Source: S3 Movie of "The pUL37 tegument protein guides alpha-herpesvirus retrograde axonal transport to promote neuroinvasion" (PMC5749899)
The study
The authors mutate conserved surface regions of pUL37, a protein that stays on the incoming capsid, in pseudorabies virus (PRV) and HSV-1, and test what this does to infection of cells, neurons and animals. The R2 mutant has five alanine substitutions in one region.

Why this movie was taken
Embryonic chick dorsal root ganglion explants were grown in a microfluidic chamber so that only the distal axons, near their terminals, met the virus. Axons were co-infected with two PRV strains with labelled capsids: wild type (pUL25/eGFP, top panel) and R2 mutant (pUL25/mCherry, bottom panel). Both panels are shown in grey and are the same mid-axon field, away from the inoculation site, in the region labelled chamber micro grooves. Exposures of 100 ms alternate between the two colours, before 1 h post infection. The arrow marks the retrograde direction (left to right, towards the proximal well with the explant); the drawing at lower left shows the chamber. No clock or scale bar is shown.

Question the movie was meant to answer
Are capsids of each virus seen in this mid-axon region, and if so, how do they move?

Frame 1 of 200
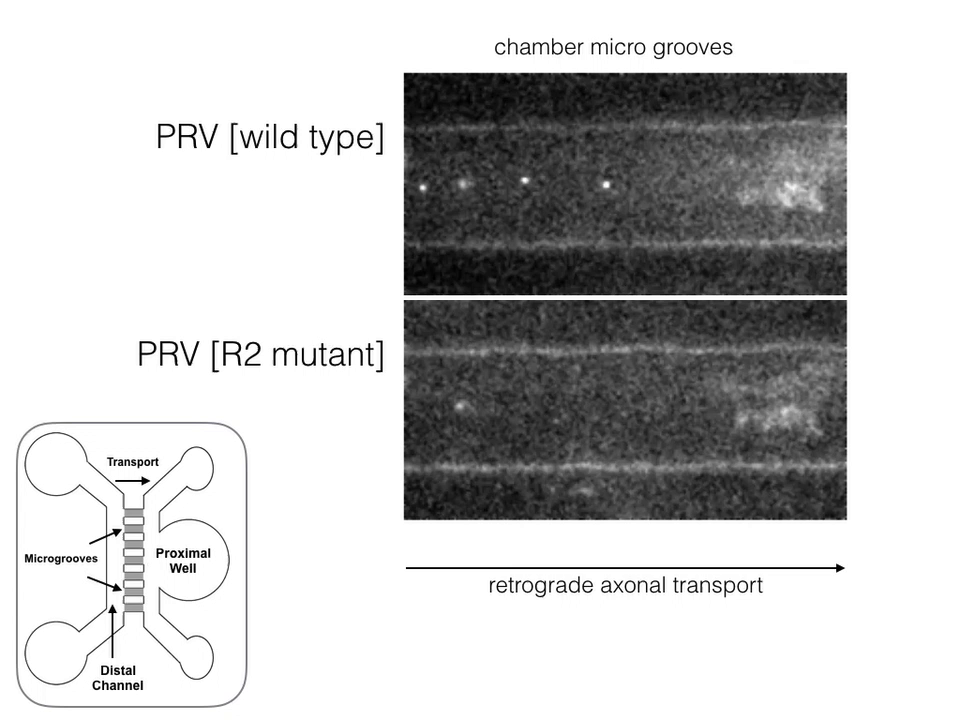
Sensory axons from the dorsal root ganglion run along this groove, linking terminals exposed to virus with cell bodies in the proximal well. In other work, alphaherpesvirus envelopes fuse at the terminal and release the capsid, which sheds most of its tegument but keeps pUL36 and pUL37. pUL36 engages dynein/dynactin, and the motor carries the capsid along axonal microtubules, whose plus ends point distally, toward the soma and nucleus. Diffusion would be far too slow over such distances. Here both viruses share the same axons, so a difference in arrival or movement would point to the R2 surface of pUL37 rather than to unhealthy axons.

Wild-type capsids have already reached mid-axon: pUL25/eGFP marks three compact puncta strung along nearly one line, as expected if they share an axon or a bundle. They have probably been delivered by dynein, although a single frame cannot show motion. The R2 channel has no equally sharp pUL25/mCherry puncta. Its one faint spot matches a blurred spot at the same place in the wild-type channel, so it is probably autofluorescent axonal material rather than an R2 capsid. The hazy patch toward the proximal side also appears in both channels and is probably cellular autofluorescence too.

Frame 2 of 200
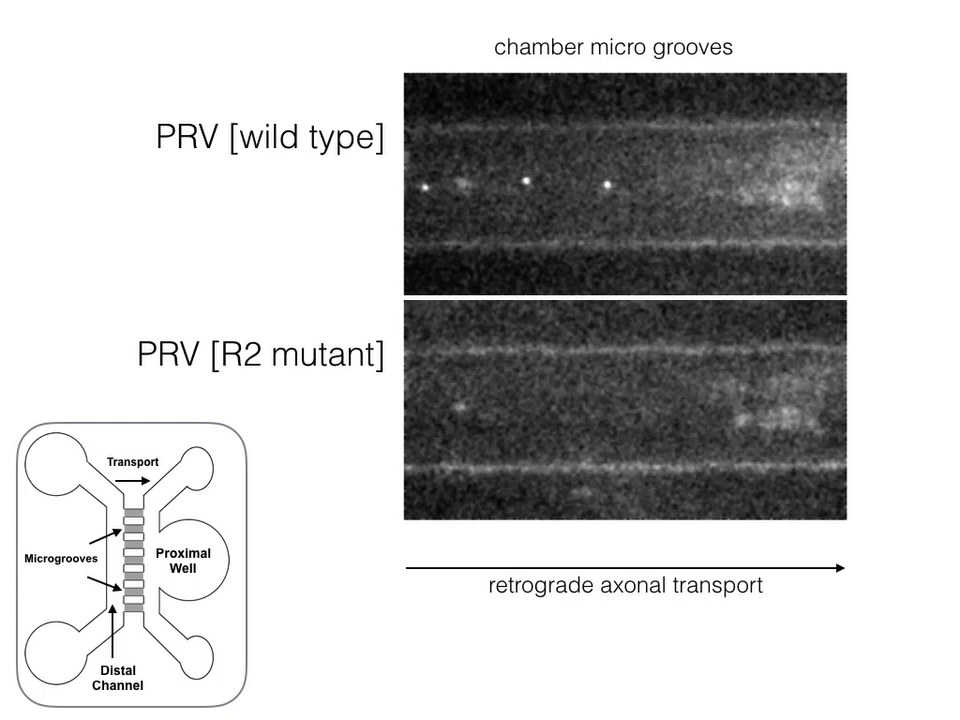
Wild-type capsids stay on their axonal path, and nothing decisive happens over this very short interval. The three pUL25/eGFP puncta keep their order and nearly their spacing, and each sits at most a hair closer to the soma than before. That is the direction dynein would carry them, but a shift this small is close to the flicker between neighbouring frames. The capsids could be starting a run, creeping or briefly paused on their microtubules, and the next frames should separate these. Their persistence as compact points does show that they are discrete particles rather than camera noise.

No R2 capsid has appeared in the same stretch of axon. The faint spot shared by both channels stays put while remaining blurred, which supports reading it as autofluorescent material. Two frames are too few to say that R2 capsids are absent from these axons.

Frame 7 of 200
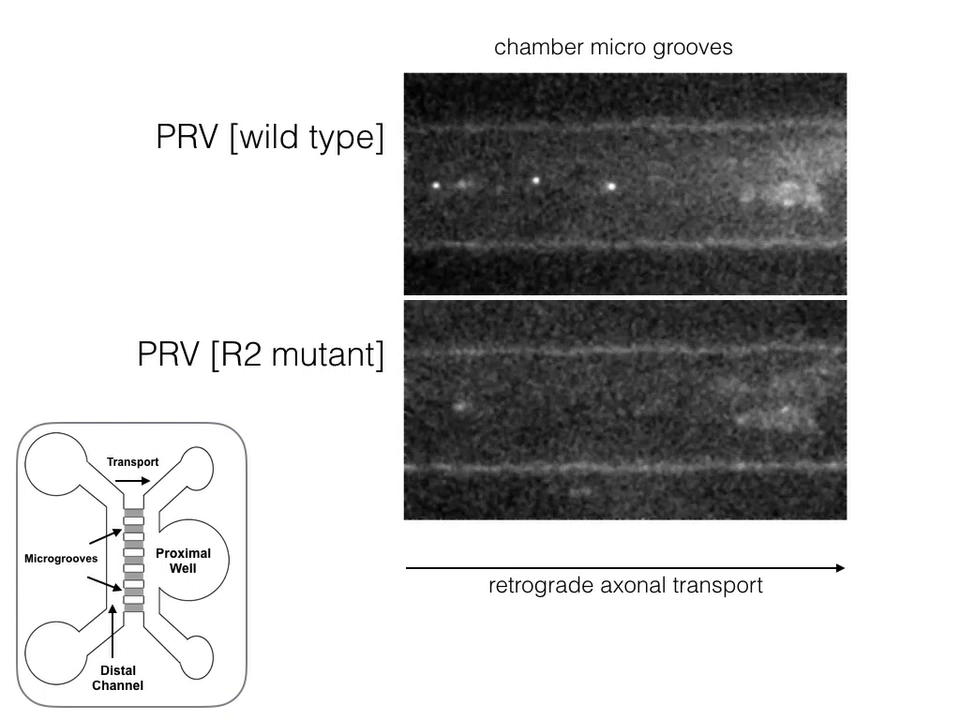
Wild-type capsids are now clearly moving toward the soma, so the tiny shifts noted earlier were probably the start of this motion. All three pUL25/eGFP puncta advance retrogradely in small, same-direction steps with no visible reversal, while the shared autofluorescent spot stays put, which rules out drift of the field. Random diffusion would not keep three particles on the same heading, so motor-driven transport, probably by dynein on axonal microtubules, fits best.

The capsids do not move in lockstep. The two trailing ones cover about the same distance, whereas the leading one covers roughly half as much, so the gap ahead of the middle capsid narrows. Each therefore seems to be an independent cargo. The leader may have fewer engaged motors, opposing kinesin or a local obstacle; these frames cannot say which.

R2 capsids still show no sharp, moving pUL25/mCherry puncta here, although the groove evidently contains axons competent for transport.

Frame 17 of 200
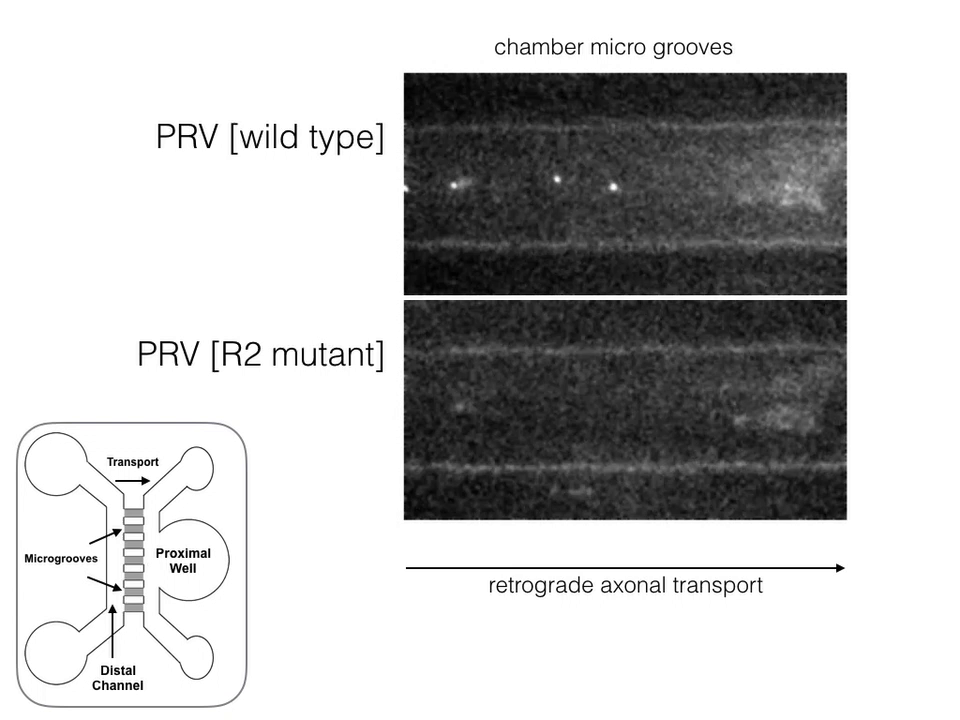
The leading wild-type capsid has practically stopped, while the two behind it keep travelling steadily toward the soma. The middle pUL25/eGFP punctum advances at an even pace without reversing, and the trailing one covers a similar distance, so the gap to the leader shrinks by about a quarter. The leader's earlier slowness now looks like the approach to a pause. It stays sharp and in place, so it is probably still tethered to its microtubule or held by an obstacle or opposing motors. Because the other capsids keep moving, the pause is local rather than a failure of transport across the groove.

A fourth wild-type punctum now appears at the distal edge of the field, in line with the others. It is probably another capsid arriving from the terminals, though its motion is not yet visible.

No pUL25/mCherry punctum follows or accompanies them, so R2 capsids remain undetected in this stretch.

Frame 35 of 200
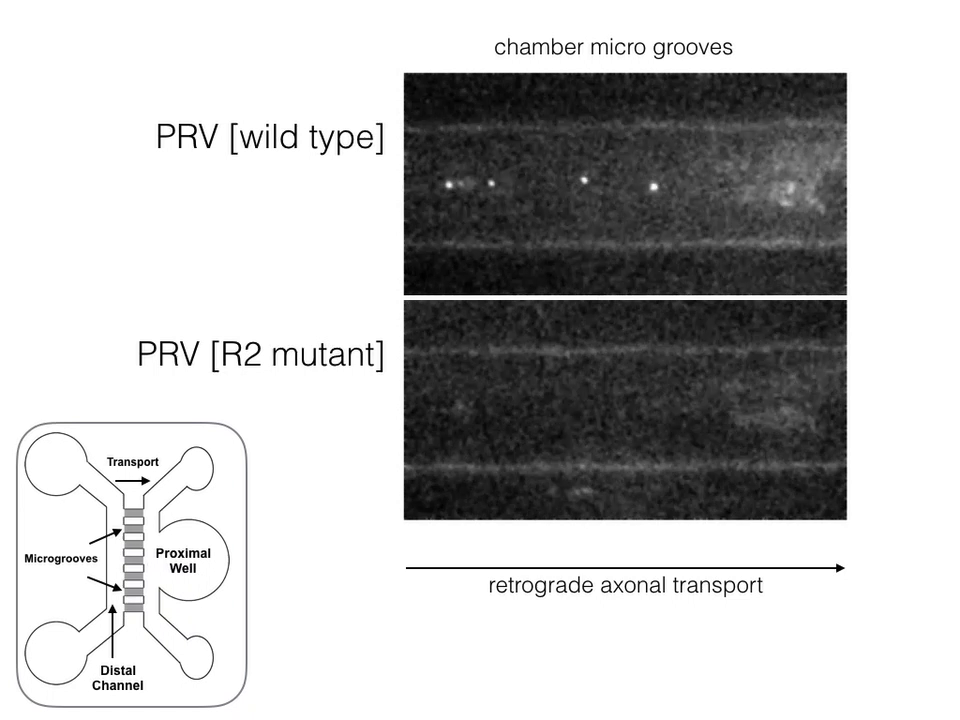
The wild-type capsid that had paused is travelling toward the soma again, so whatever held it was temporary. Its pUL25/eGFP punctum resumes almost at once and keeps advancing, while the capsid behind it now slows and the gap between them widens. The roles have swapped, which fits motors that change speed independently on each capsid, probably because the number of engaged dyneins or the opposing kinesin activity fluctuates. A fixed roadblock common to the axon becomes less likely.

The fourth punctum is confirmed as an arriving capsid: it enters from the distal side and follows the same retrograde course, covering about as much ground as the leader. The third capsid passes the shared autofluorescent spot without being held, and the spot stays behind, so this material is neither a moving capsid nor an obstacle.

All four wild-type capsids end nearer the soma, while no sharp, moving pUL25/mCherry punctum enters. This strengthens the contrast, but cannot yet tell whether R2 capsids failed to enter axons or failed to travel.

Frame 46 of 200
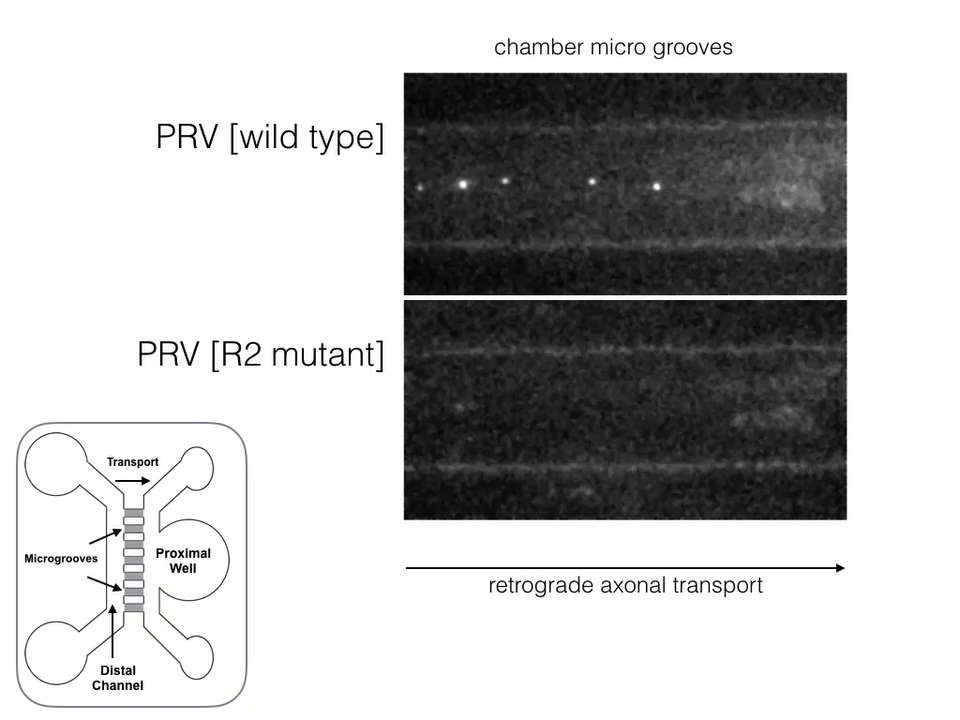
Wild-type capsids keep arriving from the terminals and continue toward the soma, each running and pausing on its own schedule. A fifth pUL25/eGFP punctum enters from the distal side and moves steadily inward, keeping pace with the third and fourth. The second capsid holds still for most of the interval and then sets off again, so its earlier slowing was also a temporary pause. The leader creeps forward and then stalls once more, so its previous restart did not become a sustained run. None makes a clear reversal. Repeated, reversible stops fit fluctuating engagement of dynein, perhaps opposed by kinesin, though local crowding remains possible.

The fourth capsid looks brighter as it crosses the stationary autofluorescent spot, probably because their signals overlap rather than because capsids have joined.

With five wild-type capsids now seen, still no sharp, moving pUL25/mCherry punctum appears. R2 delivery to mid-axon therefore seems impaired, although detection may differ between the fluorophores.

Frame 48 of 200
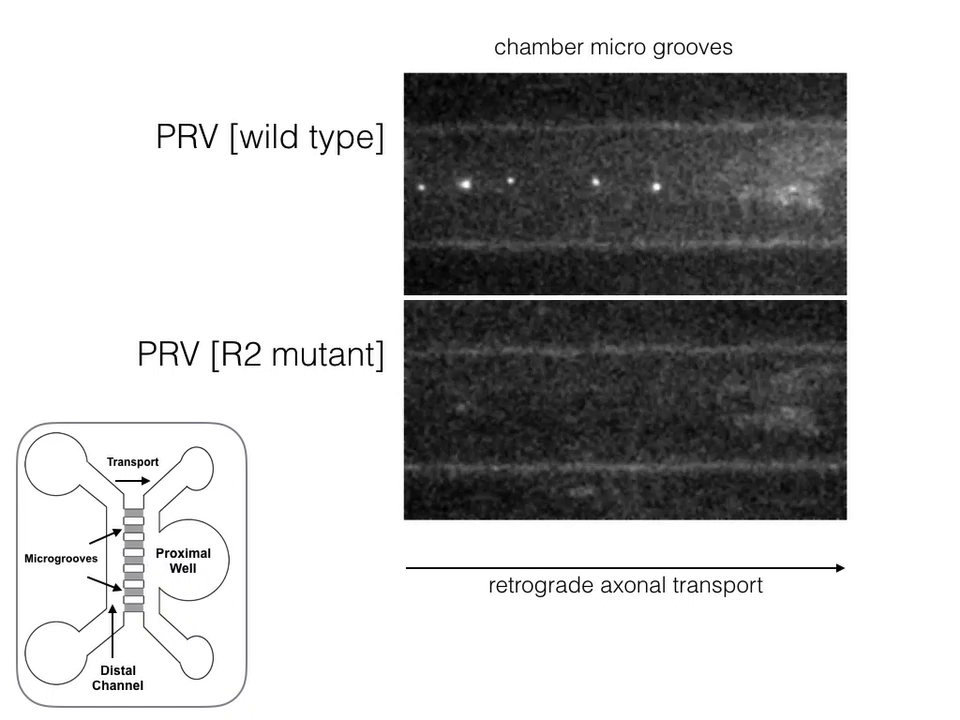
Wild-type capsids keep running independently over this brief interval. The second and third pUL25/eGFP capsids take small steps toward the soma in both successive frames, so the second capsid's restart is holding. The leader stays stalled, and the second closes slightly on it. The newest arrival barely shifts, too little to call a pause. Neighbours moving while the leader waits again favours control at each capsid, probably through how its dynein engages the microtubule, over a change in the whole axon.

The fourth capsid is beginning to clear the stationary autofluorescent material: its signal now stretches, with a dimmer shoulder on the distal side where that material sits. This supports overlap rather than capsids joining.

A small bright point within the proximal haze does not move and lies where both channels glow, so it is not yet convincing as a sixth capsid. No R2 capsid is evident.

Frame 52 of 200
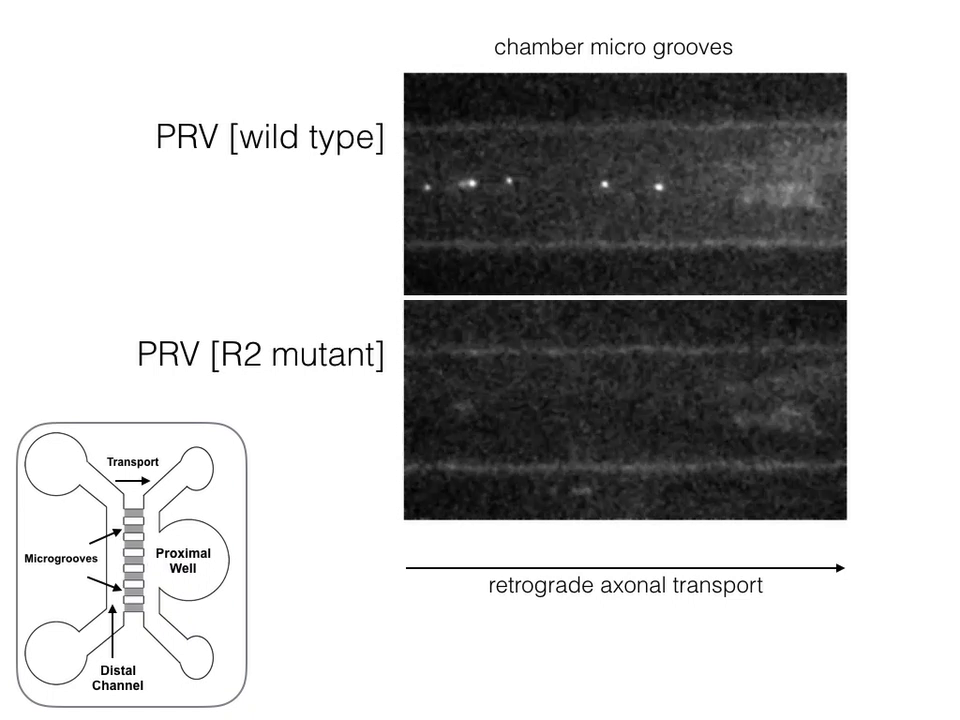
The third wild-type capsid, moving until now, has stopped, while those on either side of it keep heading for the soma. The second pUL25/eGFP capsid advances in even steps and closes on the leader, which stays nearly stalled. The fourth and fifth also move inward, so the fourth gains on the paused third. Three of the five capsids have now each paused at a different place along the groove, and the second has already passed through its pause. This again suggests stops arising at each capsid, probably from changing dynein engagement, though local crowding is possible.

The fourth capsid now stands as a sharp point ahead of the dim autofluorescent material, which remains behind. Its earlier brightening was therefore overlap, with no sign of fusion or lasting capture.

The bright point in the proximal haze faded without travelling, which weakens the case for a sixth capsid. Still no moving R2 punctum appears.

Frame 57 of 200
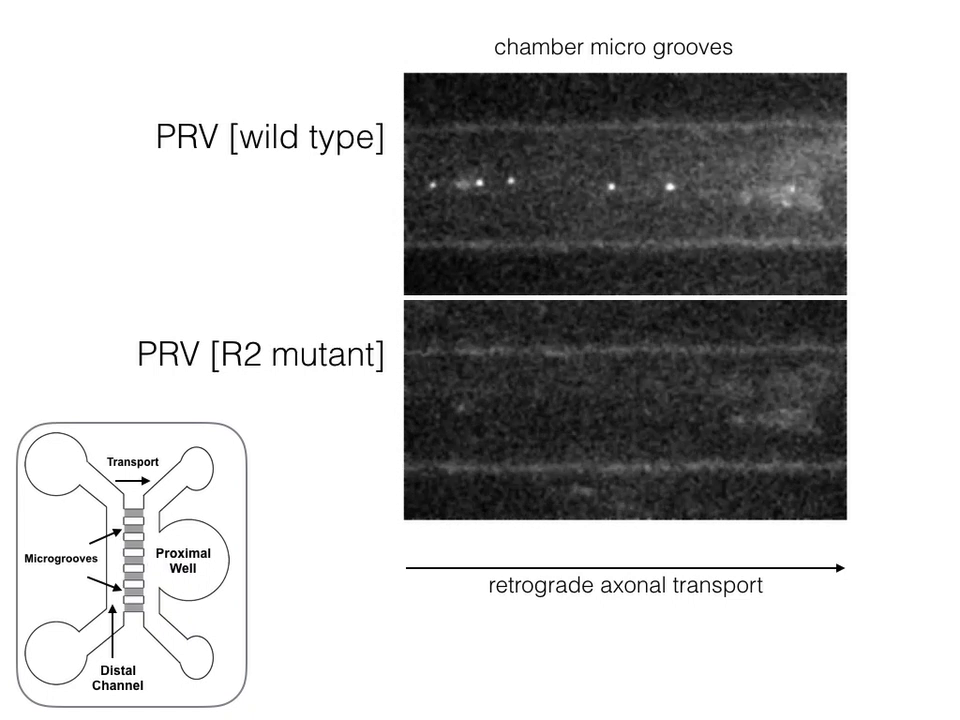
The leading wild-type capsid has left its stall and now runs fastest of the five, so its dynein was probably still able to work while it waited. Its pUL25/eGFP punctum advances toward the soma from the start of the interval and covers more than one and a half times the distance of the second capsid, which keeps moving. The gap that had been closing between them therefore starts to open again.

The third capsid remains almost still, beginning to move only in the last frame or two, although the fourth behind it moves steadily closer and the fifth follows more slowly. The fourth is now well clear of the autofluorescent material. Neighbours running while one waits still fits stop-and-go control at each capsid, though the third could be held by a local obstacle.

A bright point is visible again in the proximal haze without having travelled, so a stalled capsid and flickering autofluorescence both remain possible. No moving R2 punctum appears.

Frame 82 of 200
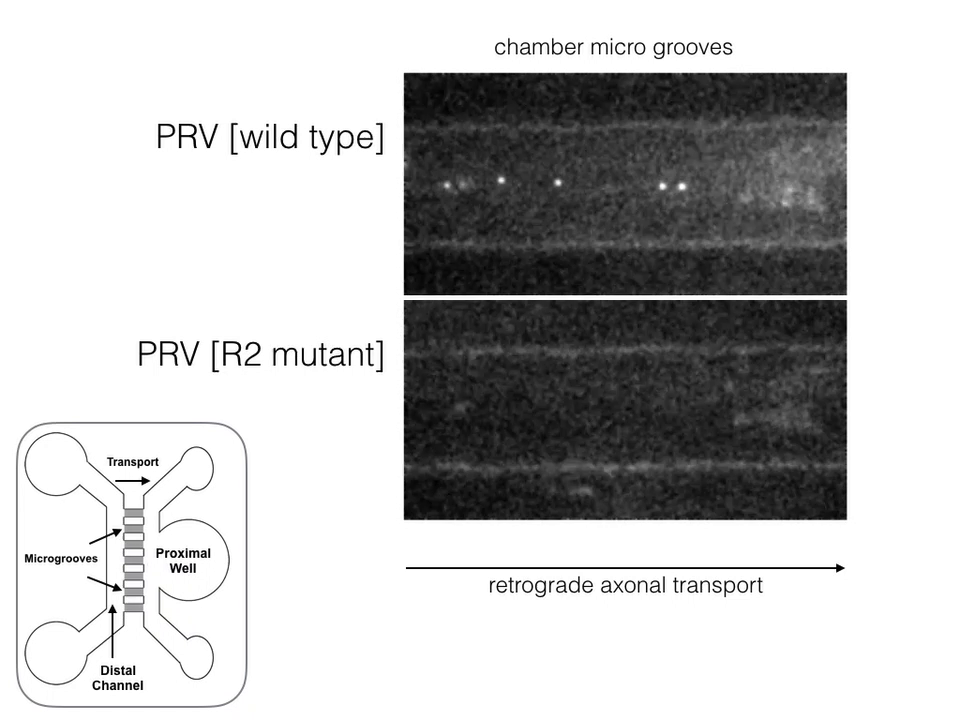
The third wild-type capsid has left its stop and is running toward the soma, so whatever held it was temporary, probably a lapse in dynein engagement. Its pUL25/eGFP punctum advances steadily throughout, nearly matching the second capsid, which makes the longest sustained run of the five. The leader's run was brief: it moves a little further, then stalls for roughly the second half of the interval, and the second closes to about a third of the earlier gap. They remain separate points. Whether the second passes, or also stops there, will help tell an individual pause from a local obstacle.

The fourth capsid slows to a near halt, then restarts with a quick advance at the end, while the fifth creeps up to the autofluorescent material. None makes a clear reversal.

The proximal bright point flickers without travelling, favouring autofluorescence. No moving R2 capsid appears; one faint spot in its channel lies outside the groove and stays fixed.

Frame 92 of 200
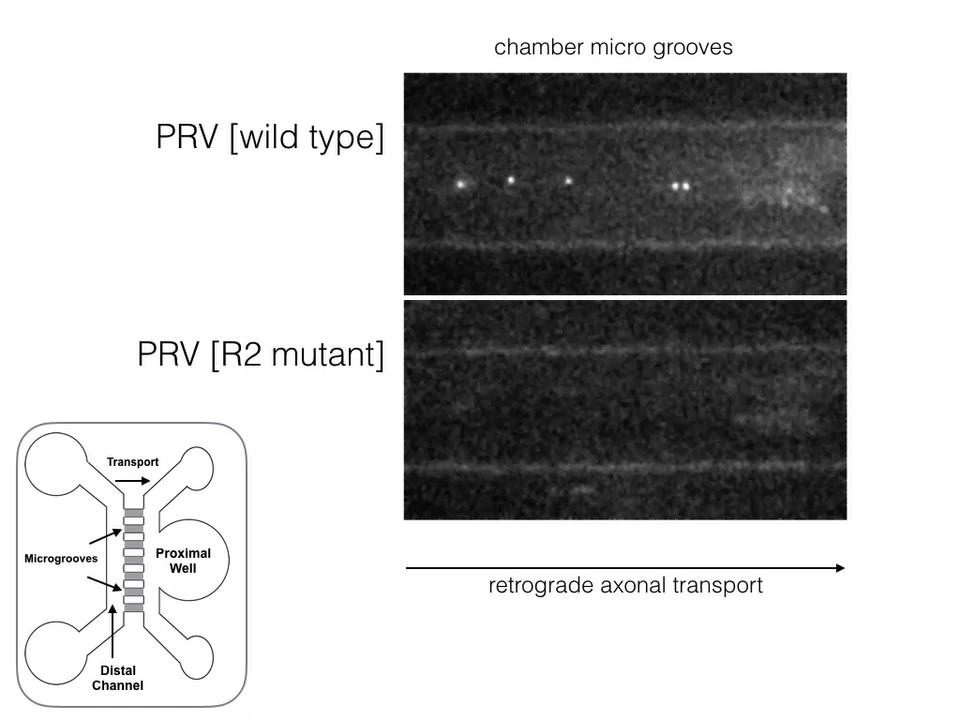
The second wild-type capsid nearly catches the stalled leader, which then moves off before the two merge. The second pUL25/eGFP punctum keeps running toward the soma while the leader stays fixed for most of the interval. The gap shrinks to less than half, then reopens slightly as the leader steps forward in the last two frames. The restart may be a chance re-engagement of dynein or a response to the approaching capsid; one short advance cannot separate these.

The third capsid keeps advancing, at about half its earlier pace. The fourth, which had just restarted, runs along and then stops again late on. It halts within about half a punctum width of the place where the third had stood still around frames 49 to 56. Two capsids pausing at one point, at different times, is what a fixed feature of the track would produce, although chance is possible with so few pauses. The fifth moves onto the autofluorescent material and looks brighter there, probably by overlap, as the fourth did.

Still no moving pUL25/mCherry punctum appears, although five wild-type capsids have now travelled this stretch.

